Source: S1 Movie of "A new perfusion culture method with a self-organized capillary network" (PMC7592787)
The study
The authors grow human umbilical vein endothelial cells (HUVECs) in a fibrin gel in a glass-bottom dish split in two by a glass separator, with human lung fibroblasts in a separate gel at the dish edge. After about a week the network the cells have formed is cut open at both ends and medium is put on one side only, so that the difference in liquid level acts as a static pressure across the gel, without a pump.

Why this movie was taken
It is part of the basic description of the culture system. Fluorescent particles (5 µm) were added as a tracer. Single panel, described as real time. Green dots are most likely the particles; red is most likely the HUVECs (RFP-labelled or lectin-stained; the caption does not say which). Frame interval, scale, flow direction and position in the dish are not given, and no clock or scale bar is printed.

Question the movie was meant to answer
Do the particles move in the gel, and if so where, in which direction and how evenly?

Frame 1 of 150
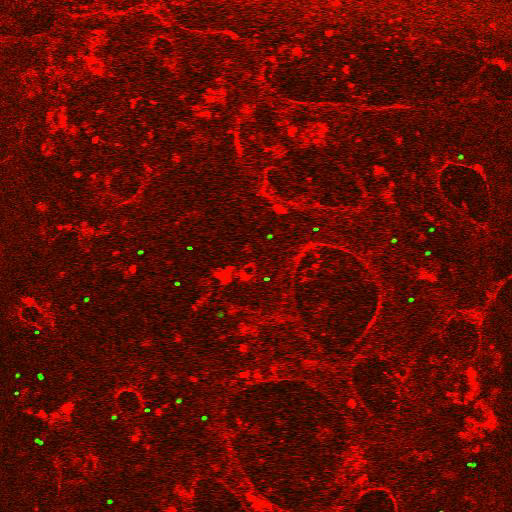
HUVECs in fibrin sprout, join and hollow out into a capillary-like network, with support from factors that fibroblasts release; here the fibroblasts sit in a separate gel at the dish edge. With both ends cut open, a difference in medium level should drive fluid through any continuous lumen. The 5 µm particles test this: fibrin pores are generally too small to let them pass freely, so sustained travel would point to open channels, and their paths would show where flow goes and how evenly.

In this optical section the endothelium, the probable source of the cell signal, forms thin curved walls around many rounded, darker areas, along with bright clumps that may be cell bodies, sprouts or debris. Roughly two dozen particles are scattered through the continuous space between these outlines, and essentially none lie inside the large closed ones. That suggests the connecting space is a wide, merged lumen and the ovals are islands of gel lined by endothelium. The alternative, that the ovals are vessels cut across and the particles sit in the gel, remains open. Particles have therefore reached this region, but one frame cannot show whether they are flowing, drifting or lodged; coherent movement around the ovals would favour the lumen reading.

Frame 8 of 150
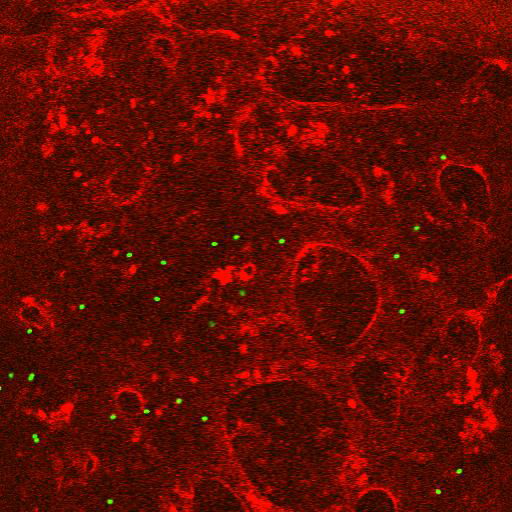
Medium is flowing through the space between the endothelial outlines: most particles travel leftward while the walls stay in place, so this is neither random drift nor a shift of the gel. Particles speed up on entering the narrow gap between the large central oval and the one above it, then slow where the space widens. One leaving the gap overtakes a slower neighbour. The same volume of fluid must move faster through a narrower section, so this supports the earlier reading of open lumen around wall-lined islands. Another particle is deflected along the flank of the same oval, so flow divides around it.

Perfusion is uneven. Several particles beside and near a small ring-shaped outline barely move, probably stuck to the endothelium or fibrin or sitting in slow fluid near a wall. At the far side, a touching pair separates and its members travel at different speeds, consistent with steep local velocity differences.

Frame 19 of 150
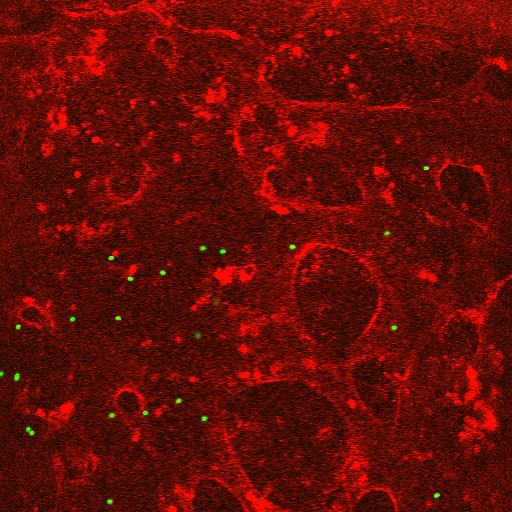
Flow continues past the endothelial outlines, and one particle now traces how the narrow gap shapes it. The particle crosses the crest of the large central oval close to its wall, its step per frame rising between four- and fivefold in the gap, then slows at the exit. Particles just ahead of it also decelerate and fan out, as expected where a stream leaves a constriction for a wider lumen. Farther on, a particle heading for the space between the small outline at the outflow side and the small ring picks up speed again, so that passage probably narrows too. Another slips slowly down the central oval's upstream flank, again supporting divided flow around a wall-lined island.

Behind the oval, two particles drift slowly, and one blurs and fades, probably leaving the optical section, so the channels have depth and flow is not confined to this plane.

Two particles near the small ring, and one farther off, stay fixed throughout while the two touching the ring barely creep. Adhesion to endothelium or fibrin fits the fixed ones best; slow near-wall fluid could explain the creepers. The endothelial walls hold their shape, so moving particles reflect fluid flow rather than deformation of the gel.

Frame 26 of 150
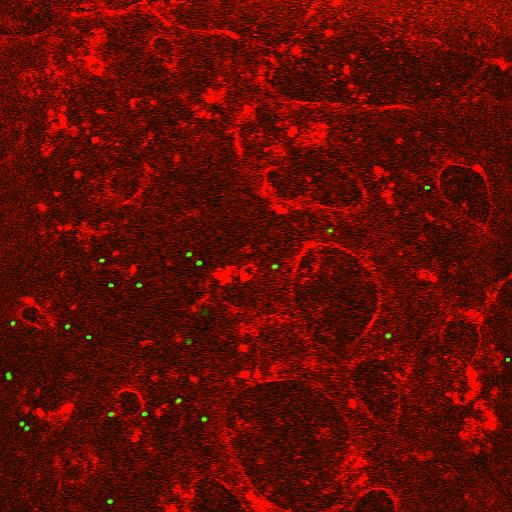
Medium keeps flowing through the endothelium-lined space, and the narrow gap now accelerates a second particle. As it moves in between the large central oval and its neighbour, its step per frame rises about fourfold, again fitting a fixed flow squeezed through a smaller section. The particle that passed earlier slows to about half its initial pace and curves in behind the oval. Streamlines probably close around the obstacle there, as expected for slow viscous flow in such small channels.

Farther downstream, followers gain on the particles ahead, so neighbouring fluid layers still move at different speeds. Beyond them, the particle nearing the space between the small outflow-side outline and the small ring keeps gaining speed, so the slow zone behind the oval is only local. Flow is not simply parallel either: upstream, a particle slides along the flank of a smaller oval, across the main direction, showing that local paths follow the endothelial boundaries.

The two dim particles behind the oval still drift while out of focus, supporting flow at other depths. The two particles touching the small ring keep creeping at an even, very slow pace, which fits sheltered near-wall fluid better than trapping; their two fixed neighbours are more likely stuck.

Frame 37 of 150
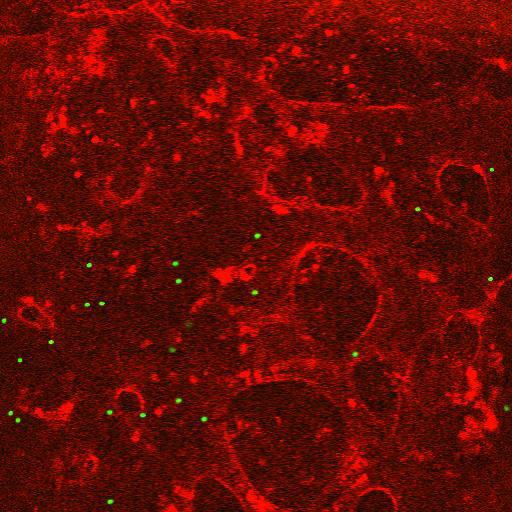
Both routes around the large central oval now show the same speeding-up in a narrow place. The particle on its slower flank is drawn towards the cleft between this oval and the smaller one next to it, and its step per frame rises four- to fivefold. The second branch therefore probably narrows too, and the two outlines stand apart as separate islands. Meanwhile the particle leaving the first gap slows to about a third of its speed, and the one ahead bends further behind the oval, supporting streamlines that close around it.

Downstream, a particle runs past the small outline near the outflow side, still gaining speed, and overtakes one closer to its wall, consistent with slower fluid beside the endothelium and with a second convergence of the stream there. New particles arrive from upstream. One rounds a smaller oval by the same rim that an earlier particle followed, and that earlier one now leaves the oval for the first gap, so this rim is a repeated supply route. The two particles touching the small ring creep on, its neighbours stay fixed, and the walls hold still.

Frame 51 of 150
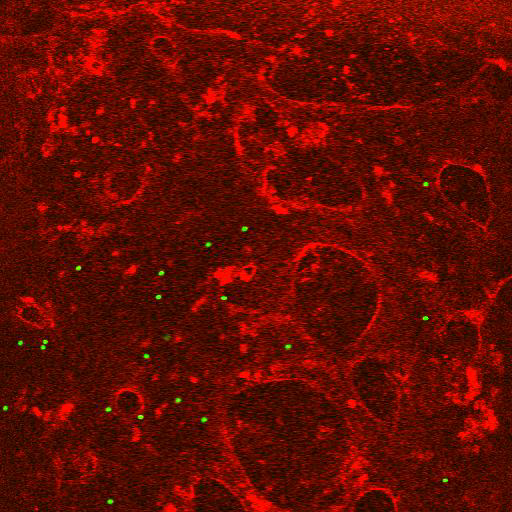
Flow now clears the second branch, confirming that fluid passes on both sides of the large central oval. The particle in the cleft between this oval and the smaller one emerges, drops to about half its speed, and curves in behind the oval, so the cleft is an open, continuous channel rather than a dead end. A third particle races through the first gap, its step per frame rising about eightfold before falling again, so the acceleration belongs to the channel's shape, not to any one particle.

Upstream, a particle rounds the rim of a smaller oval and turns down behind it, at up to three or four times the pace of its predecessor on the same path. Two particles on one route at such different speeds probably lie at different depths, with slower fluid near a floor or roof. Another enters near the upstream endothelial clumps and slants away from the main stream, probably feeding a separate route.

Particles nearing the outflow side speed up roughly one and a half times as the stream converges past the small outline there. One dim particle behind the central oval sharpens, so it has probably entered the optical section and flow has a depth component. Near the small ring, two particles creep and their neighbours stay fixed.

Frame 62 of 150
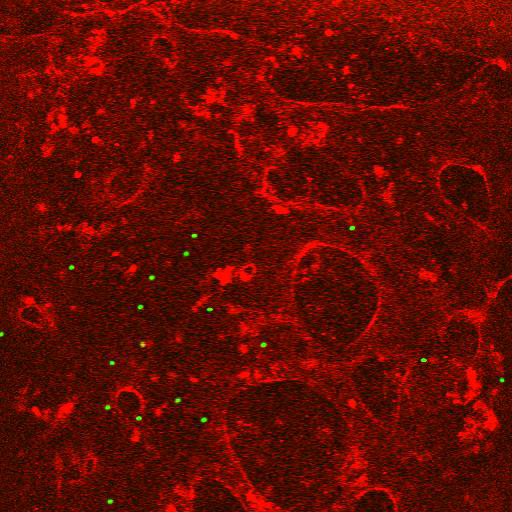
Medium keeps taking several parallel routes around the endothelium-lined islands. A fourth particle slows beside the upstream oval, is drawn obliquely into the first gap and speeds up about eightfold, again consistent with acceleration set by the gap's geometry. The particle already through it slows to about half its speed and nearly catches the one ahead, as the stream spreads into the wider lumen.

Upstream, a side route is now clearer. One particle continues down the downstream flank of a smaller oval while a new arrival descends the other flank, so flow probably divides around it. The one slanting away leaves the field on that side, so at least some fluid turns away from the main stream.

Behind the central oval, the second of the two dim particles also comes back towards focus, and both now move about one and a half times faster as they head for the outflow side, so the slow zone drains onward instead of holding them. The cluster that was travelling together leaves at that side. Near the small ring, the two touching particles creep on along their slow paths and the others stay put; adhesion probably explains only the fixed ones.

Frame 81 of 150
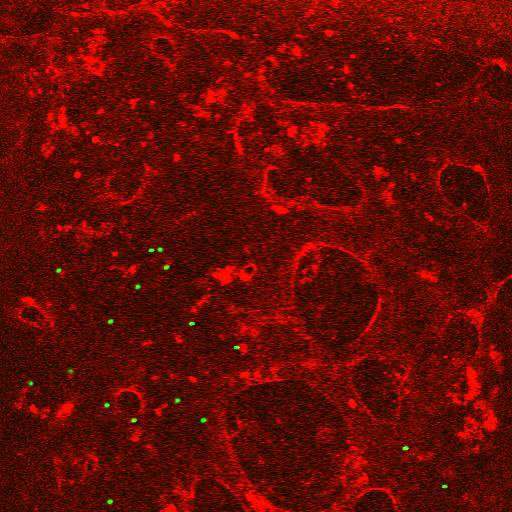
The side route turns partly downstream but still runs across the main direction. The particle descending between two smaller ovals follows the flank of the lower one, slows, and slants downstream beneath it. A second one rounds the upstream endothelial clumps, dims and brightens as if it briefly left the optical section, roughly doubles its pace, and also slants downstream. Pressure therefore drives medium by more than one route, but earlier particles left the field at the side near here, so whether this branch runs parallel to the main stream is open.

In the main stream, the particle in the first gap slows roughly tenfold from its peak and draws up almost beside the one ahead, as the same flow spreads into the wider lumen. The two particles that had drifted dimly behind the central oval are now nearing the outflow side several times faster than those still behind it. The slow zone is therefore local, and the stream speeds up again between the small outflow-side outline and the small ring.

No particle now approaches the first gap, which indicates a sparse tracer supply, not stalled flow. By the small ring, two still creep and the others stay fixed.

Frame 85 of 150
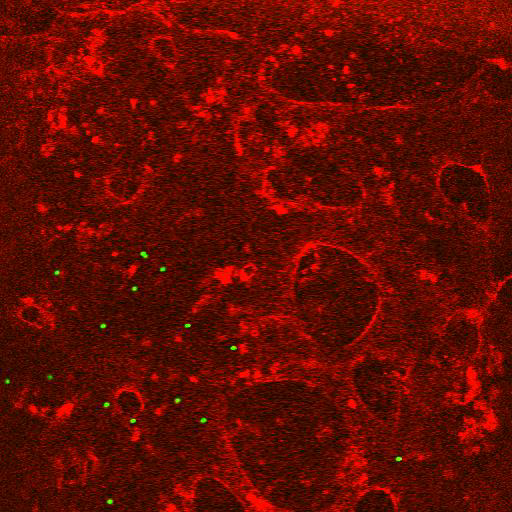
Medium is still flowing through the endothelium-lined space, and particles from the first gap are bunching where the lumen widens. The trailing particle covers about twice the distance of the leader and closes up on it until the two images touch. A speed difference between neighbouring fluid layers explains this best; they may lie at slightly different depths, and contact alone does not show adhesion. Behind the central oval, particles crawl, whereas the two that have left that zone for the outflow side, one of them dim again, advance steadily at several times that rate.

The side route turns away once more. The particle from the upstream clumps moves downstream but increasingly across the main direction, keeps its high speed, and leaves the field beside a small outline at the edge. The one following it also drifts that way, more slowly. This branch therefore probably runs around that outline, and whether it rejoins the main stream is unseen.

The particles near the small ring remain fixed or barely creep.

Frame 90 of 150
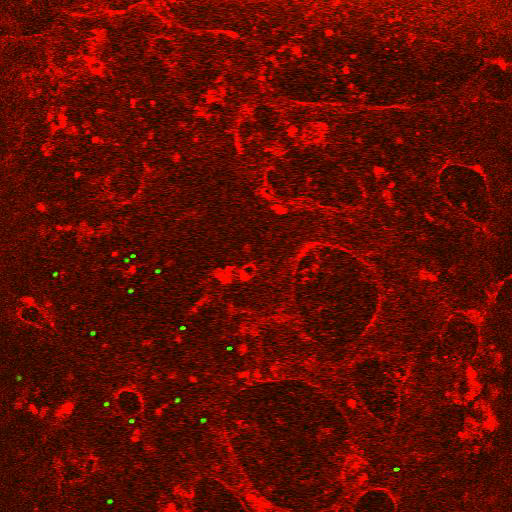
Medium still flows, and the touching pair beyond the first gap now comes apart: the trailing particle slides past the former leader on its flank and pulls ahead, covering roughly twice the distance. The contact was therefore a close pass without lasting adhesion, consistent with fluid layers that move at different speeds, though a difference in depth is also possible.

The spread of speeds within this wide lumen remains large. A dim particle towards the outflow side advances steadily at several times the pace of those behind the central oval, and the one ahead of it leaves the field. Yet another particle in apparently open space on the outflow side barely creeps; it may sit close to a floor or roof of the lumen that this section does not show.

In the side branch, the remaining particle now moves almost straight across the main direction, towards the small outline its predecessor passed, supporting a shared route there. The particles around the small ring remain fixed or barely creep, and the endothelial walls hold their shape.

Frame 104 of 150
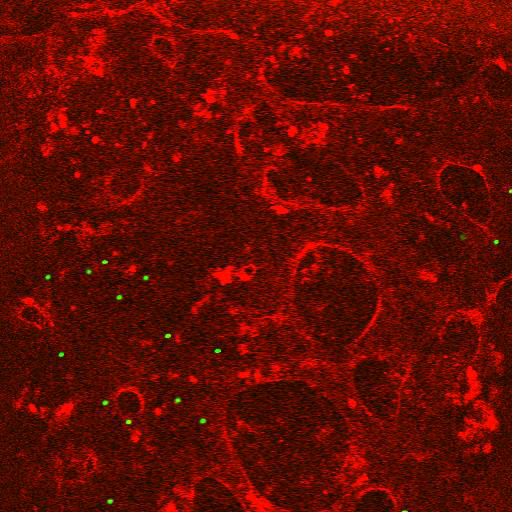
Medium keeps perfusing the lumen, and fresh tracer now arrives: three particles enter in turn from upstream, and the first two slip past the strand trailing from the upstream oval. This confirms that the earlier lull was a gap in particle supply, not stalled flow. The first covers ground several times faster than the particles beyond the first gap, then slows and dims while heading inward, probably leaving the optical section.

The side-branch particle accelerates and even veers slightly upstream as it rounds the upstream face of the small outline at the field edge. Fluid deflected by an endothelium-lined island explains this better than drift would.

The pair that came apart keeps separating, with the former trailing particle still ahead but dimmer for a while, so depth probably contributes to their speed difference. Particles behind the central oval crawl, while one passing through open lumen towards the outflow side covers more than twice their distance. Around the small ring, three remain fixed and two creep.

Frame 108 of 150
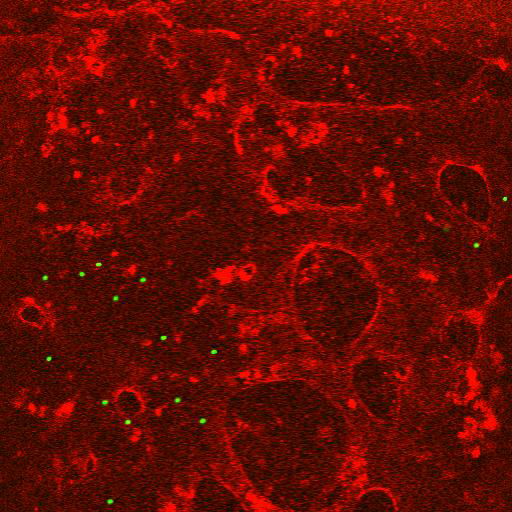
Medium from upstream now divides around the upstream oval's tail and feeds the main stream at more than one depth. The third incoming particle turns down the oval's upstream flank, following its endothelial outline, while the second, already clear of the trailing strand, heads downstream at about twice that pace. The first, out of focus and fading further, still keeps nearly the same pace as the second but veers across towards the approach to the first gap. Flow therefore probably continues outside this optical section, with faster and slower layers in a lumen that has depth.

The side-branch particle leaves the field beside the small outline, so whether that branch rejoins the main stream stays unknown. The separated pair now travels at nearly equal speed, so the layers they occupy probably differ less here. Particles behind the central oval crawl, while one nearer the outflow side covers about three times their distance. Around the small ring, two still creep, probably in sheltered fluid, and the others scarcely move, as adhesion would predict.

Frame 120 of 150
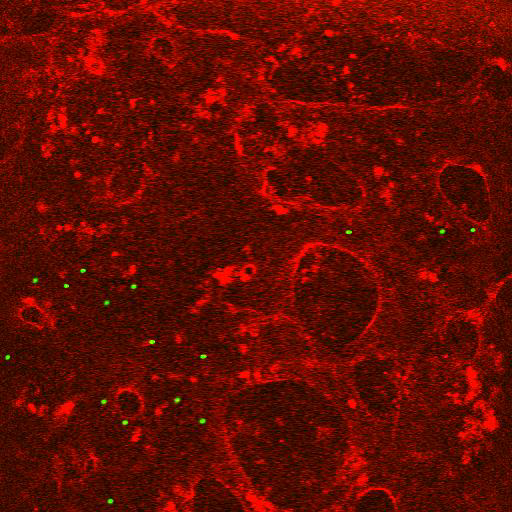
Medium outside this optical section feeds back into the first gap: the dim leading particle, which earlier seemed to be leaving the section, returns to focus as the channel between the central oval and its neighbour draws it in. Its step rises about fivefold on entry, most of it in the last few frames, so this gap again accelerates the stream, this time including fluid from another depth.

Upstream, the third particle hugs the oval's endothelial wall, rounds its tail and turns downstream, roughly doubling its pace. The second slows by about half and the third closes on it. Where the second now moves slowly, the dim particle passed about twice as fast while out of focus. Faster fluid therefore probably lies off this plane, with slower layers here closer to a floor, roof or side wall.

Beyond the central oval, most particles crawl, while one near the outflow edge covers about three times their distance at a steady rate. Around the small ring, two particles creep along and the others stay nearly fixed; adhesion probably holds only the latter.

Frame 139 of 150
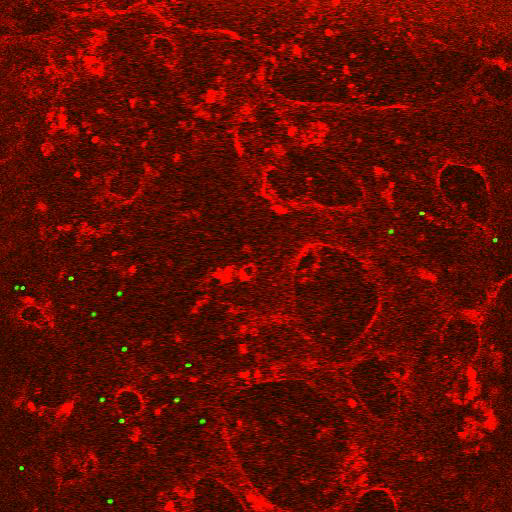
Medium keeps flowing, and the first gap again works in three dimensions. The particle inside it crosses the crest of the central oval at high speed and dims within a couple of frames while still moving fast. It then slows about eightfold, bends behind the oval and fades. It therefore probably leaves the optical section again, carried into a wider lumen with depth. Even so, it moves about twice as fast as earlier, sharply focused particles did there, again placing faster fluid off this plane.

Upstream, the second particle more than doubles its step as it nears the gap. The third slows and slants towards the upstream oval's trailing strand before turning downstream. It stops gaining on the second, consistent with drag near the endothelium. A new particle enters along the same oval flank as the third, so tracer delivery by this route repeats.

Near the outflow edge, one particle overtakes most of the way to its neighbour, so layers still shear. One that had crawled behind the central oval doubles its pace as it moves on. Another enters from the side where the side branch left view and moves obliquely downstream. That branch could rejoin the main stream here, although the link is unseen. The particles around the small ring creep or stay fixed.

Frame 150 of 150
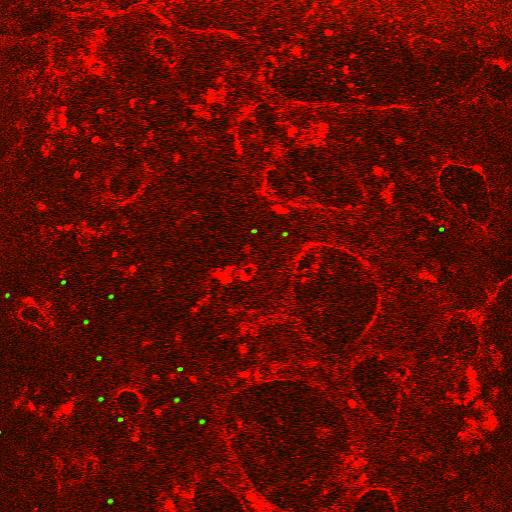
Pressure-driven medium still perfuses the endothelium-lined lumen, and two particles now cross the first gap on different fluid layers. The third incoming particle, which had stopped gaining on the second, curves off the upstream oval's strand and speeds up about eightfold. The second only nearly triples its pace. Their images merge beside the central oval and separate, with the third probably ahead, before both slow. Passing without sticking suggests different depths or distances from a wall, so the gap's acceleration also depends on a particle's path within it.

The newest particle rounds the same oval's tail, confirming a repeated supply route. At the outflow edge, one member of the close pair leaves, as does the oblique particle, so whether the side branch rejoins remains unseen.

Particles near the small ring creep or stay fixed. With stationary walls, the movie supports directed but uneven flow through connected channels; without a printed scale or frame interval, the paths cannot give absolute speeds.

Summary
HUVECs in fibrin appear to have built a broad, interconnected lumen broken by endothelium-lined islands, probably gel. The difference in medium level most likely drives fluid through it. At frame 1 the tracer lies between the islands. By frame 8 most particles travel one way while the walls stay still. Throughout, particles speed up in the gap above the central island and slow beyond it, as expected when a fixed flow is squeezed through a narrower section. By frame 51 fluid has visibly passed both sides of that island. Behind the island particles crawl, but many speed up again as the stream converges near the outflow side (frames 19–90). A side route bends around other islands (frames 62–108), but its rejoining is never seen. Tracer supply lapses around frame 81 and resumes by frame 104. One particle blurs, refocuses in the gap and fades again (frames 104–139), so flow extends in depth. At frame 150 flow continues and the network holds its shape. No clock is shown, so times are frame numbers only.

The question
Particles do move, along the space between endothelial outlines and around the closed islands. Net travel is leftward as displayed, with local detours along walls and a side route that leaves across the main stream. Flow is very uneven in space: particles race through the central gap (frames 26, 51, 62, 120, 150), crawl behind the central island, and barely move near the small ring. Peak steps in the same gap differ about threefold between particles. In time it looks steady: two particles crossing the same stretch about 35 frames apart keep the same speed. Several out-of-focus particles run roughly one and a half to almost three times faster than focused ones at the same place, so this plane probably misses the fastest fluid in places. The movie clearly answers whether, and in which direction, particles move. It answers where only partly: coherent routes favour lumen over fibrin, but one optical section cannot prove an enclosing wall. The same paper's red-cell movie supports the reading, because red cells fill the space around a similar oval and stay out of it. Evenness is judged by relative speeds, since the frame interval is missing and tracer is sparse. Pressure as the driver comes from the set-up; it was not varied here.

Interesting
1. Slow zone beside the small ring. Across frames 1–150, the two particles touching the ring creep steadily, one around its outline and one away from it; two neighbours shift only slightly, and one farther particle stays fixed. Slow flow sheltered by the large lower island probably explains the creepers, while adhesion remains likely for the fixed one. Confidence is moderate. Raising or reversing the pressure should move only free particles.

2. A lumen like a sheet with islands. With the 5 µm tracer as a rough ruler, the central island is about 0.1 mm wide, far larger than the intussusceptive pillars of zebrafish, 4 µm or less (PMC10706262). It looks more like a tissue island in a capillary mesh. In chick membrane, such meshes can coalesce into wider flow paths as islands disappear (PMC8669669); vessel fusion here is a guess. Confidence is moderate for the geometry, low for its origin. Z-stacks with labelled fibrin, VE-cadherin and dextran, plus imaging during formation, would test this.

3. A tracer-free region. In all 150 frames, no particle appears among the clumps and walls farthest to the side of the main stream. It may be unperfused, or fed at another depth. Confidence is low, given the sparse tracer. Dextran perfusion in three dimensions, followed by KLF2 staining, could relate flow to endothelial state.

